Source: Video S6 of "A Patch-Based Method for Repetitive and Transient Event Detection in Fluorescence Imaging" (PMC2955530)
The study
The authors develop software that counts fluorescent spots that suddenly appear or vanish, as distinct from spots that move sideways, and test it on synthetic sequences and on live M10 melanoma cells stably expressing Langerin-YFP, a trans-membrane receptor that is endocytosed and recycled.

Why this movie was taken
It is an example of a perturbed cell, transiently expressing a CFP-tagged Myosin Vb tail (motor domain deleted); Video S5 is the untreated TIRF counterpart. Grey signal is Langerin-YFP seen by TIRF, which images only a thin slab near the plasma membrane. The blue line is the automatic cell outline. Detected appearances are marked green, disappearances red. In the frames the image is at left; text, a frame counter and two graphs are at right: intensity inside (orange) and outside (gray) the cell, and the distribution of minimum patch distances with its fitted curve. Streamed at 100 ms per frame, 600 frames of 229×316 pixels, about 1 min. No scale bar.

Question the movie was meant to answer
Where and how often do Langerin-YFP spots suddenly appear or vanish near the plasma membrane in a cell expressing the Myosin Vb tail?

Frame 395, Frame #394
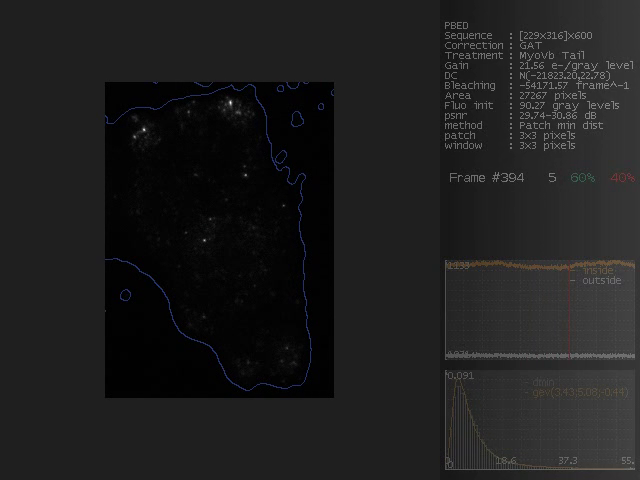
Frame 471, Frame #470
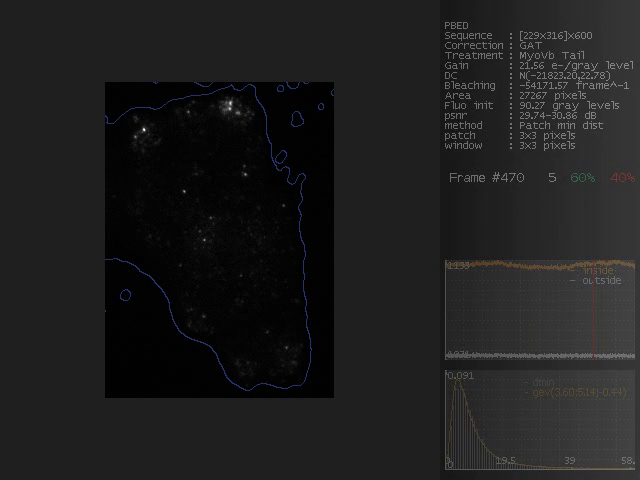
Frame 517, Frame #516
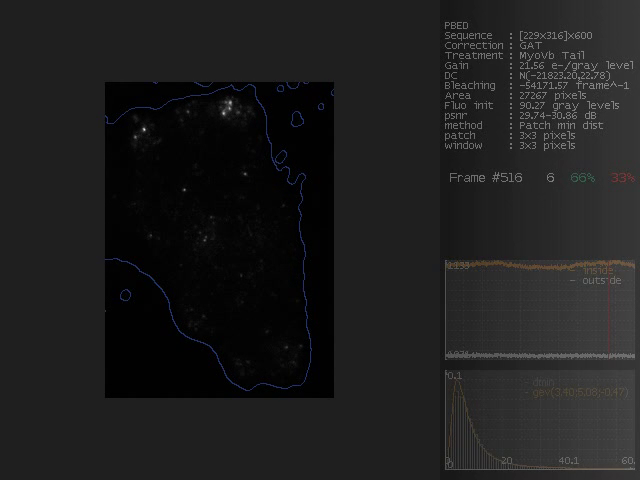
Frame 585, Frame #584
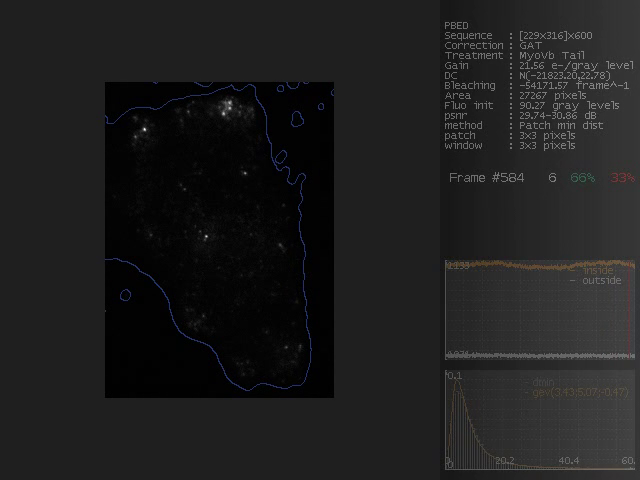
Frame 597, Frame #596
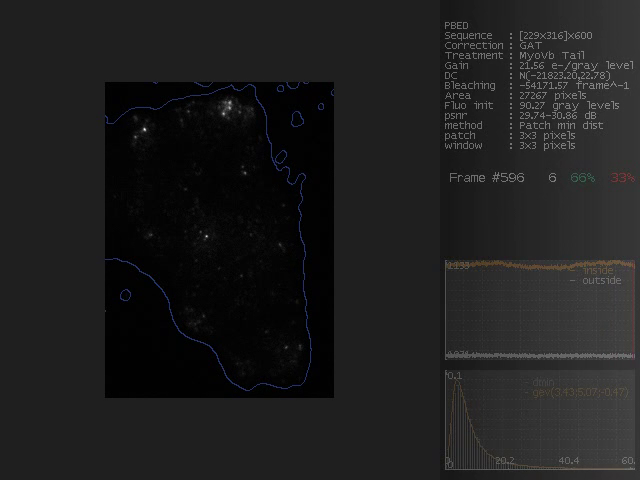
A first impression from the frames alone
A fast visitor stops beside a held carrier, which then loses most of its brightness. The carrier was held for about 15 s. A fainter one ran in along a nearly straight path, stopped beside it at about frame 558, and roughly a second later the held carrier dropped by a third, then settled near a third of its former brightness. The visitor then faded out. The order suggests a contact effect: removal of part of the receptor, a tug that moved the carrier deeper, or competition for one tether. Coincidence is a real alternative because this is one case. The visible loss is not balanced by a clear gain in the visitor, which argues against simple transfer in the focal slab.

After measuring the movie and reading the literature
Spot dims after a neighbour stops nearby
In one cell, a fast spot parks about eight pixels from a bright stationary spot, which loses about a third of its light 0.7 s later; in the few other visits that could be counted, dimming was not clearly more common than chance, so the link is unproven.

The cause of this event cannot be tested in the movie: there is no depth measurement, no filament label, and only one cell with the Myosin Vb tail in TIRF. What is seen is one event. A bright Langerin carrier sits almost still for about 15 s. From frame 549 a fainter carrier runs nearly straight toward it at 2.2 px per frame and stops at frame 560. At frames 566-570 the held carrier loses about a third of its light and then keeps fading. Steady display gain and neighbouring spots exclude a global change.

The description needs three corrections. The visitor stops 8.3 px away, several spot widths, and is still there at the drop; it moves to about 6 px only afterwards, with no visible bridge. The held carrier had been declining irregularly from about frame 521, before the visitor was visible, though the step is distinct. The visitor does brighten, by an amount similar to the loss, but after the step.

The claim needs other visits to be followed by dimming more often than chance. Per unique visit, with outline artefacts removed, untreated Video S5 gave 9 of 39 drops below 0.67 where random times gave 10.0. In this movie, without the reported event, it was 1 of 36 against 0.6. Looking from the other side, 106 of 108 drops in S6 and 505 of 514 in S5 had no detected visitor. Against my reading, milder dimming (below 0.75) followed 4 of 37 visits here against 1.4 expected (p = 0.025), and 3 of 36 against 1.2 without the reported event (p = 0.08); two of those three share one visitor. Few visitors contribute, so a small effect in this cell is not excluded.

I hold coincidence most likely (about 68%): a held carrier leaves the focal slab or loses receptor by itself, while another pauses nearby. A tug through a shared filament is next (about 20%): the path points at the carrier and it shifts 0.4 px, though not toward the visitor, and the two flicker together hardly more than a distant spot does. Transfer and fusion are less likely, as the step comes before the visitor's gain and the spot does not widen. Depth and content cannot be separated.

The source paper shows a fixed spot that progressively disappears (Fig 1D), and plots event rates; it says its method cannot follow later fate. It reports no such encounter in what I read. Nearest opened work is kiss-and-run exchange at sorting endosomes, where vesicles really dock, and Myosin Vb as a tether. What remains new is one suggestive order of events, without a shown link.

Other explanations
1) Remote mechanical effect through a shared filament, about 20%. For: path aimed within 1 px, 0.4 px shift at the drop, common late fade, weak excess of mild dimming in S6. Against: shift not toward the visitor; residual brightness correlation 0.39, against 0.28 with a distant spot; no excess in S5. 2) Contact or receptor transfer, about 8%. For: the visitor gains about 100-200 units after 571, similar to the roughly 210 lost. Against: the step (566-570) precedes that gain and happens at 8.3 px; no bridge; an unlabelled or dim tubule is not excluded. 3) Visit-triggered fusion or partial release, about 4%. Against: no flash, no widening; the late rise at 560-562 is within its earlier fluctuation. 4) Bleaching, focus or display change: excluded as cause of the step by steady neighbours and gain.

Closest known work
Nearest opened: PMC9359993 (passages): kiss-and-run of Rab5 and Rab11 vesicles at sorting endosomes, with fluorescence lost or gained during docking. Same: brightness changes during an encounter of endosomal carriers. Differs: real docking, many events; here 6-8 px apart, one event. PMC2533098 (passages): Myosin Vb as dynamic tether, tail overexpression interpreted as releasing it; no visitor-triggered release in those passages. PMC4217495 (listing only): kiss-and-run exocytosis of receptors. PMC2955530 Fig 1D (opened): a fixed spot that progressively disappears. What is left as new: only an order of events in one pair, with no demonstrated link.

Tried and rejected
Repeated frames (near-duplicates only at file frames 1-4), display gain, drift or focus: rejected as cause. Post-arrival ratio test did not flag the seed, so it is weak evidence. Case-control and unique-visit random-time test both recovered it (frame 560, 8.0 px, ratio 0.64). The a check run list included outline artefacts and repeated spot-times; a check removes both. Neither test has power for a small effect (17 and 18 distinct visitors in pairs). Detection of faint visitors is incomplete, so 'no visitor' means none detected. No bridge. Linked flicker not clearly above a distant spot. Needed but impossible here: depth, filaments, second colour, other Myosin Vb tail cells. Pixel size not found in the text read; 0.107-0.16 um/px is assumed, giving about 2.4-3.5 um/s and a gap of 0.9-1.3 um.

